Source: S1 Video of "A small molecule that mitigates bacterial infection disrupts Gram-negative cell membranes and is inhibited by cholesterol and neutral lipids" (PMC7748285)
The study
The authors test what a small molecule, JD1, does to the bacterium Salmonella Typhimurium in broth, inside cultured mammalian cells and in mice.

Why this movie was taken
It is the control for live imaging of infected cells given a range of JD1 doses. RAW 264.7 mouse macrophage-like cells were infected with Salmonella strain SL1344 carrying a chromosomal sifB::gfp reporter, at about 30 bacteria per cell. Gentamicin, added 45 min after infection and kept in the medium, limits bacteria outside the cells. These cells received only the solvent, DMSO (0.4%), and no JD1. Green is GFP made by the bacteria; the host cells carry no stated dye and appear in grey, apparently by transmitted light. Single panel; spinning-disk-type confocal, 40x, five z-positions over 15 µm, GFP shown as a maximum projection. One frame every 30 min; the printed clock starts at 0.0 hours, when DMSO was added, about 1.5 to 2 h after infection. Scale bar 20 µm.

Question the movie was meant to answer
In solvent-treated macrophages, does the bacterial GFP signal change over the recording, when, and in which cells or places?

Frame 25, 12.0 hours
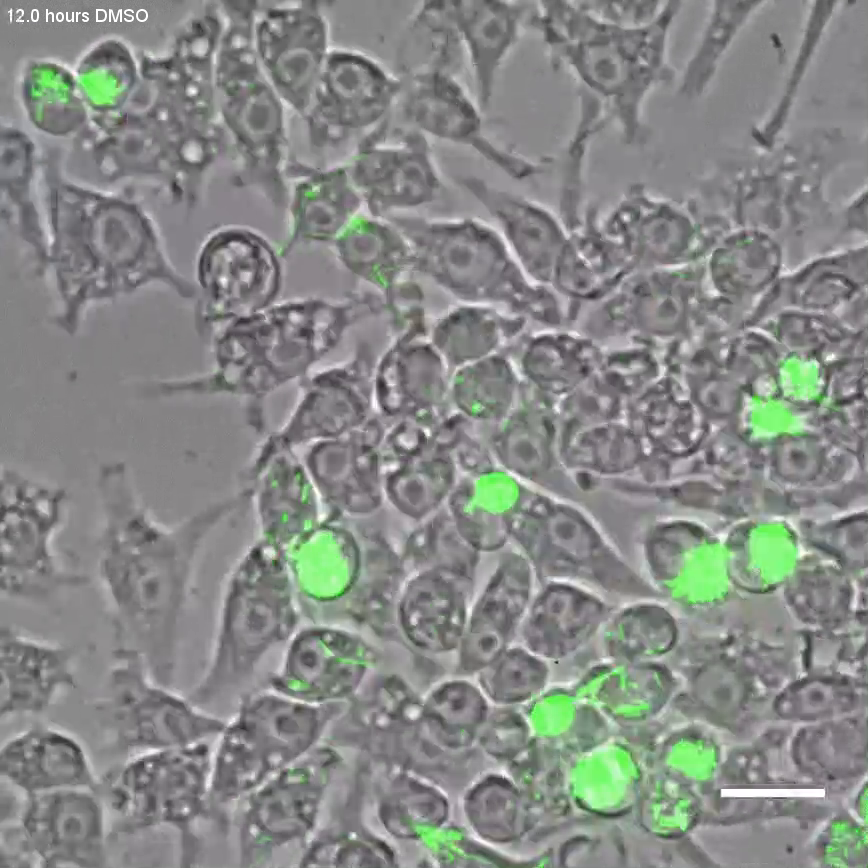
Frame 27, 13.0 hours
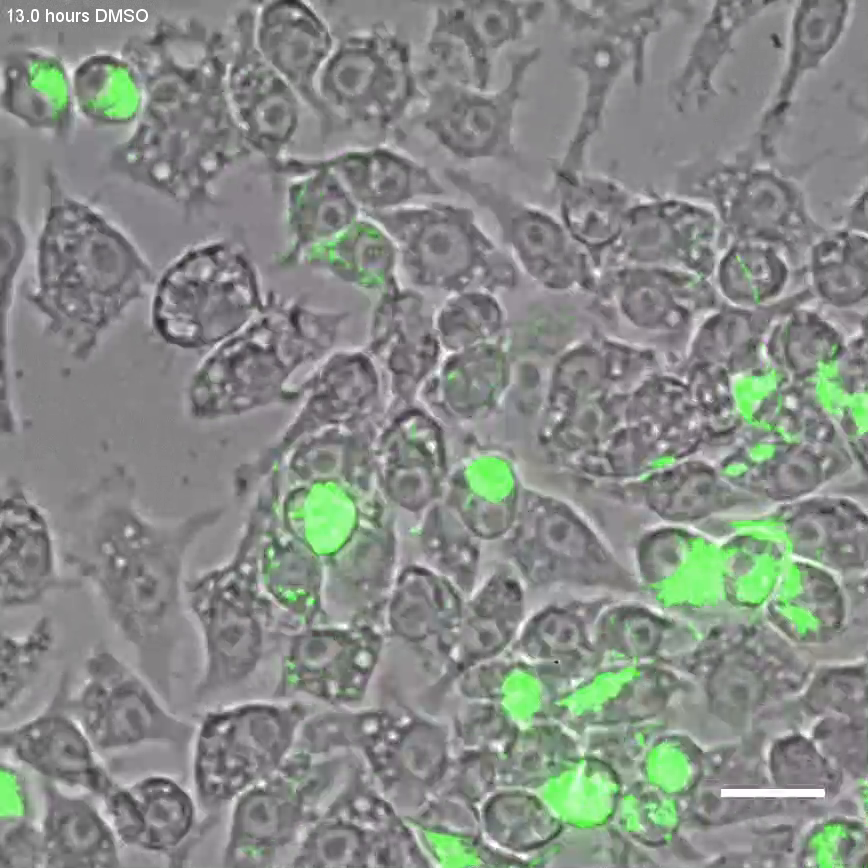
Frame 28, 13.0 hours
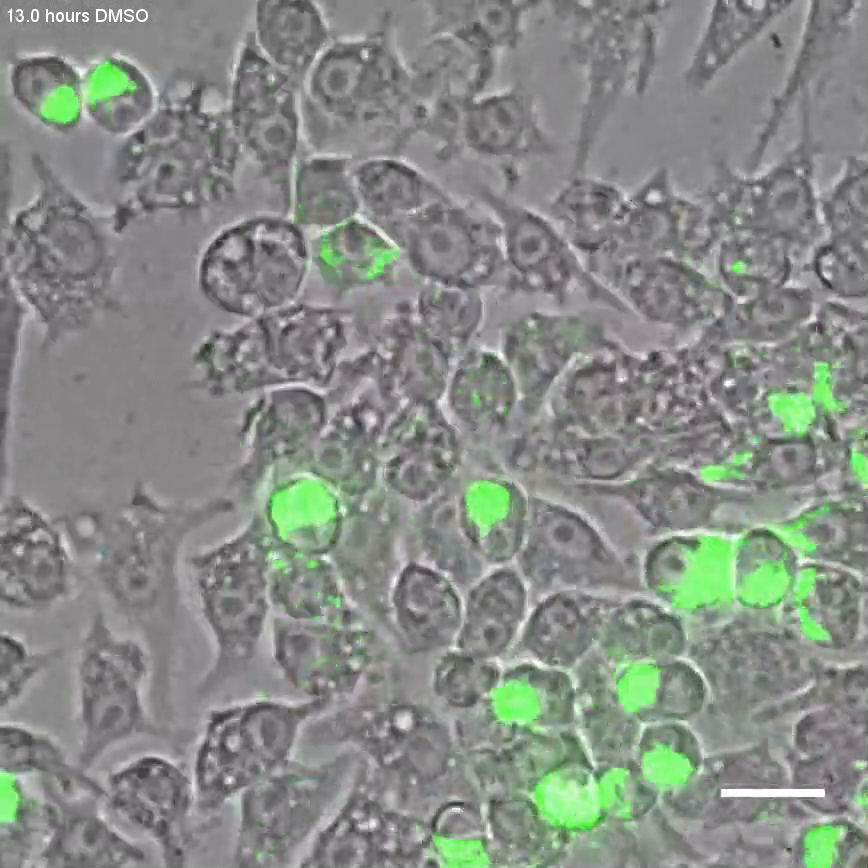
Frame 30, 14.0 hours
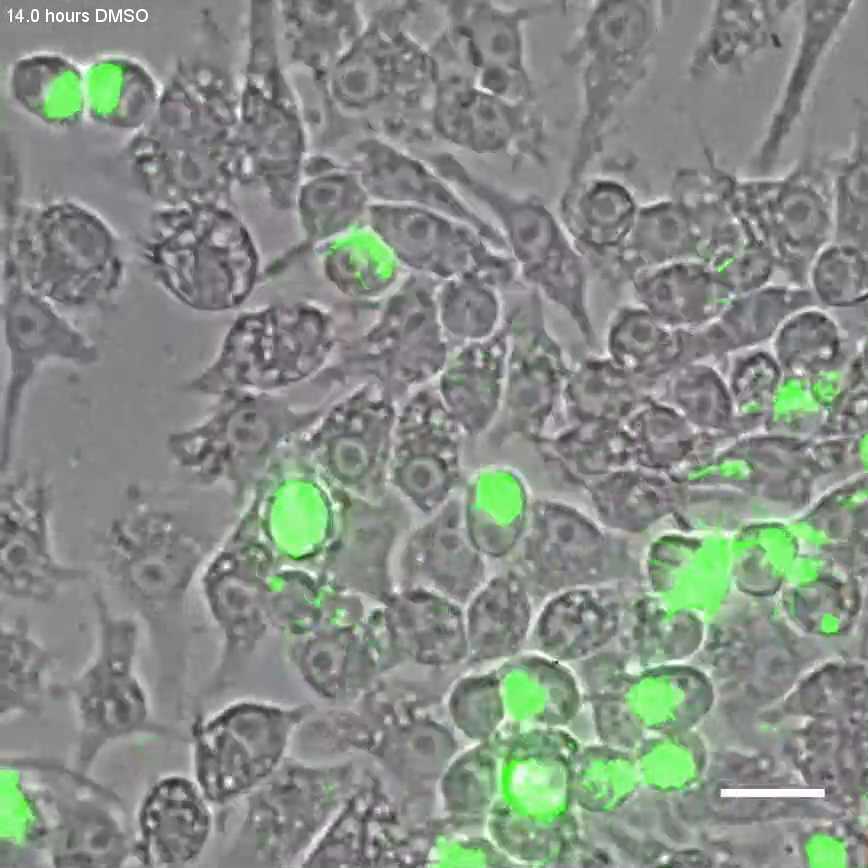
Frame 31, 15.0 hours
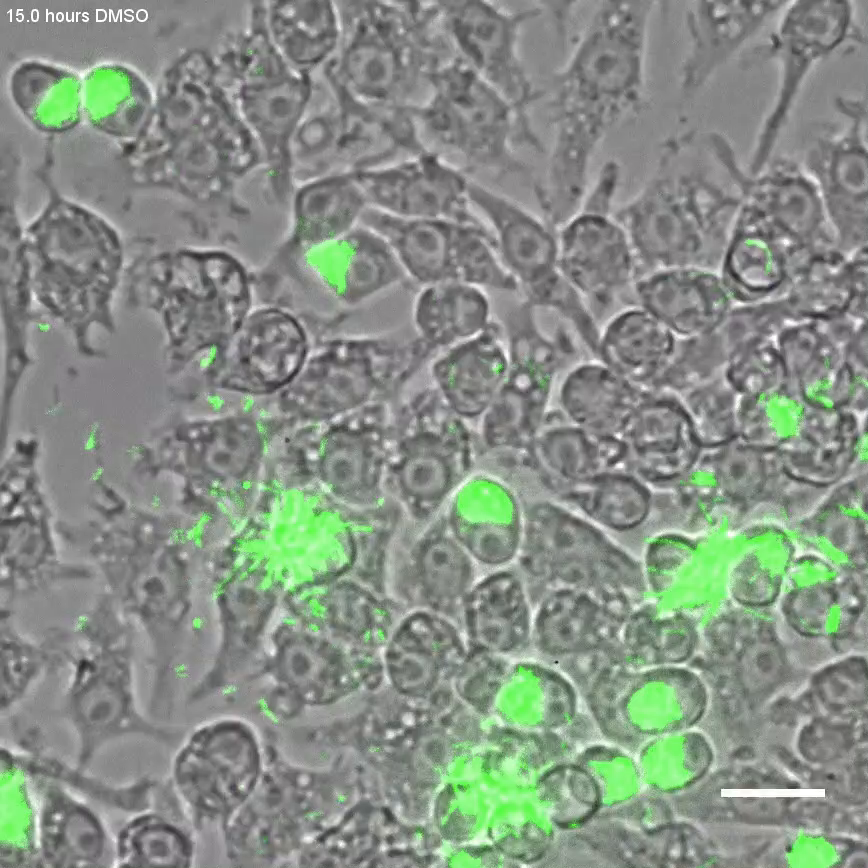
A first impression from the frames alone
Bacteria appear in a touching neighbour within one half-hour step while the packed host keeps its outline. Seen: between frames 25 and 26 a strand appears along the packed host's upper side and patches appear on or in a macrophage that was in contact and dark. The host keeps an outline and a mass. By frame 29 bacteria curve around that neighbour's nuclear region, which suggests that at least some are inside it. This precedes the first obvious rupture by about 2 h. Bacterial growth is too slow for the step, and no new host cell appears that would indicate division. Inference: contact-dependent transfer, such as a neighbour nibbling or partly engulfing a live or failing host, or a small non-explosive leak. If real, this route would shield bacteria from gentamicin. Entry of bacteria or a loaded process from outside the field is the main alternative.

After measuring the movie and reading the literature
Packed macrophage spills Salmonella onto touching neighbours
In one event, a Salmonella-packed macrophage kept its outline while, within 30 minutes, bacteria appeared around it and in or on a touching neighbour that had been dark; whether they leaked out or were passed directly cannot be decided from this movie.

The tests that would decide how the bacteria moved cannot be run here: there is no membrane label, no death dye, no inside/outside stain, and only a projection every 30 minutes. What follows is one event.

In solvent-treated macrophages a few cells become packed with GFP-bright Salmonella. Near the right side, two packed hosts sit together and the right one touches a macrophage with no detectable green. Between frames 25 and 26 green area around the pair rises from 5,836 to 9,831 pixels, x1.68, while the whole field grows about x1.14 per step. The step survives three thresholds and ranks in the top 2-7% of comparable changes. The neighbour had no pixel above a low threshold in frames 22-25. The observation is real.

Where the bacteria go is less tidy than first described. With outlines moved to test their effect, 36-52% of the scored new signal lies outside the named neighbour, much of it along the donor's upper edge. The donor keeps a rim but looks smaller, by hand-read outlines. This suits a partial leak into the spaces between cells, followed by sticking and probable uptake; patches lie within the neighbour's outline in frames 27-32, though projection cannot separate inside from on top.

Several measurements do not help that reading. Whether the donor lost bacteria depends on the outline used. Faint green around the pair does not rise at the event. No spray of free rods is seen. Direct contact transfer therefore stays a serious rival, at about 25% against about 55% for a leak.

Other movies give little repetition. Transfer into one dark neighbour was seen in 0 of 4. In 1 of 4 (S2), packed hosts kept outlines while rods scattered around them, which shows that a kept outline does not prove an intact host. A packed host in S3 released nothing by the last frame. S4 and S5 had no packed hosts in the frames viewed, so they cannot test it.

The paper's Fig 1G plots only summed GFP; S1 and S2 Figs do not address spread, and no text found describes it. The nearest paper opened, PMC4786427, already reports contact-dependent transfer of S. Typhimurium between macrophages in gentamicin; exit and infection of neighbours is also stated in PMC9414335. What is left as new is at most one imaged example with an undecided mechanism.

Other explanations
1) Contact-dependent transfer (nibbling or partial engulfment), about 25%. For: contact before the step, dark recipient, patches at the contact and then beside its nucleus, donor outline persisting, no free spray. Against: simultaneous strand above the donor and signal near a second neighbour. A mixture is possible.
2) Donor extending loaded processes over or under neighbours, seen in projection, about 10%. For: maximum projection, donor area not clearly reduced, recipient area fluctuates. Against: patches follow the neighbour's outline in frames 27-32.
3) Bacteria or a loaded cell from outside the field or the upper-right cluster, about 8%. Against: right 16 px strip at y 480-700 empty in frames 22-27 and new signal contiguous with the pair. For: the upper cluster rearranges at frame 27 and green appears at the edge above; transit within 30 min possible.
4) Growth, focus or display artefact, about 2%. Against: no prior signal, too fast, persists, no matching field-wide jump.

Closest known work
Nearest: PMC4786427 (opened by passages), Steele et al. 2016: live-imaged contact-dependent transfer of Francisella between J774 macrophages, and S. Typhimurium transfer between primary macrophages in gentamicin, correlating with MHC-I exchange. Same: pathogen, macrophages, contact. Differs: their Salmonella evidence in the passages read is population-level membrane exchange; here membrane exchange and donor viability are unmeasured. Left as new: at most one imaged Salmonella event from a heavily packed RAW 264.7 cell.
PMC9414335 (opened by passages): states that intramacrophage Salmonella exits and reinfects neighbouring cells; S. Enteritidis, bulk assays in RAW 264.7.
PMC3427505 (opened by passages): imaged reinfection of RAW 264.7 by added S. Typhimurium, not from a neighbour.
PMC6499538, PMC12043706: abstracts only; Francisella transfer and merocytophagy.

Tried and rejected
Display or focus jump: no global jump at frame 26. Entry from the right edge: strip empty through frame 27. Donor mass balance: sign depends on outline. Ring haze as a sign of lysis: no rise at the event. Area-step test on visible releases: printed numbers are the earlier frame of each step; it finds S1 30-31, 31-32, 32-33 (up to about x3.5) and S2 29-30 (about x3), larger than this event. Correction: my first draft said about half the new signal was elsewhere; the outline test gives 36-52%.

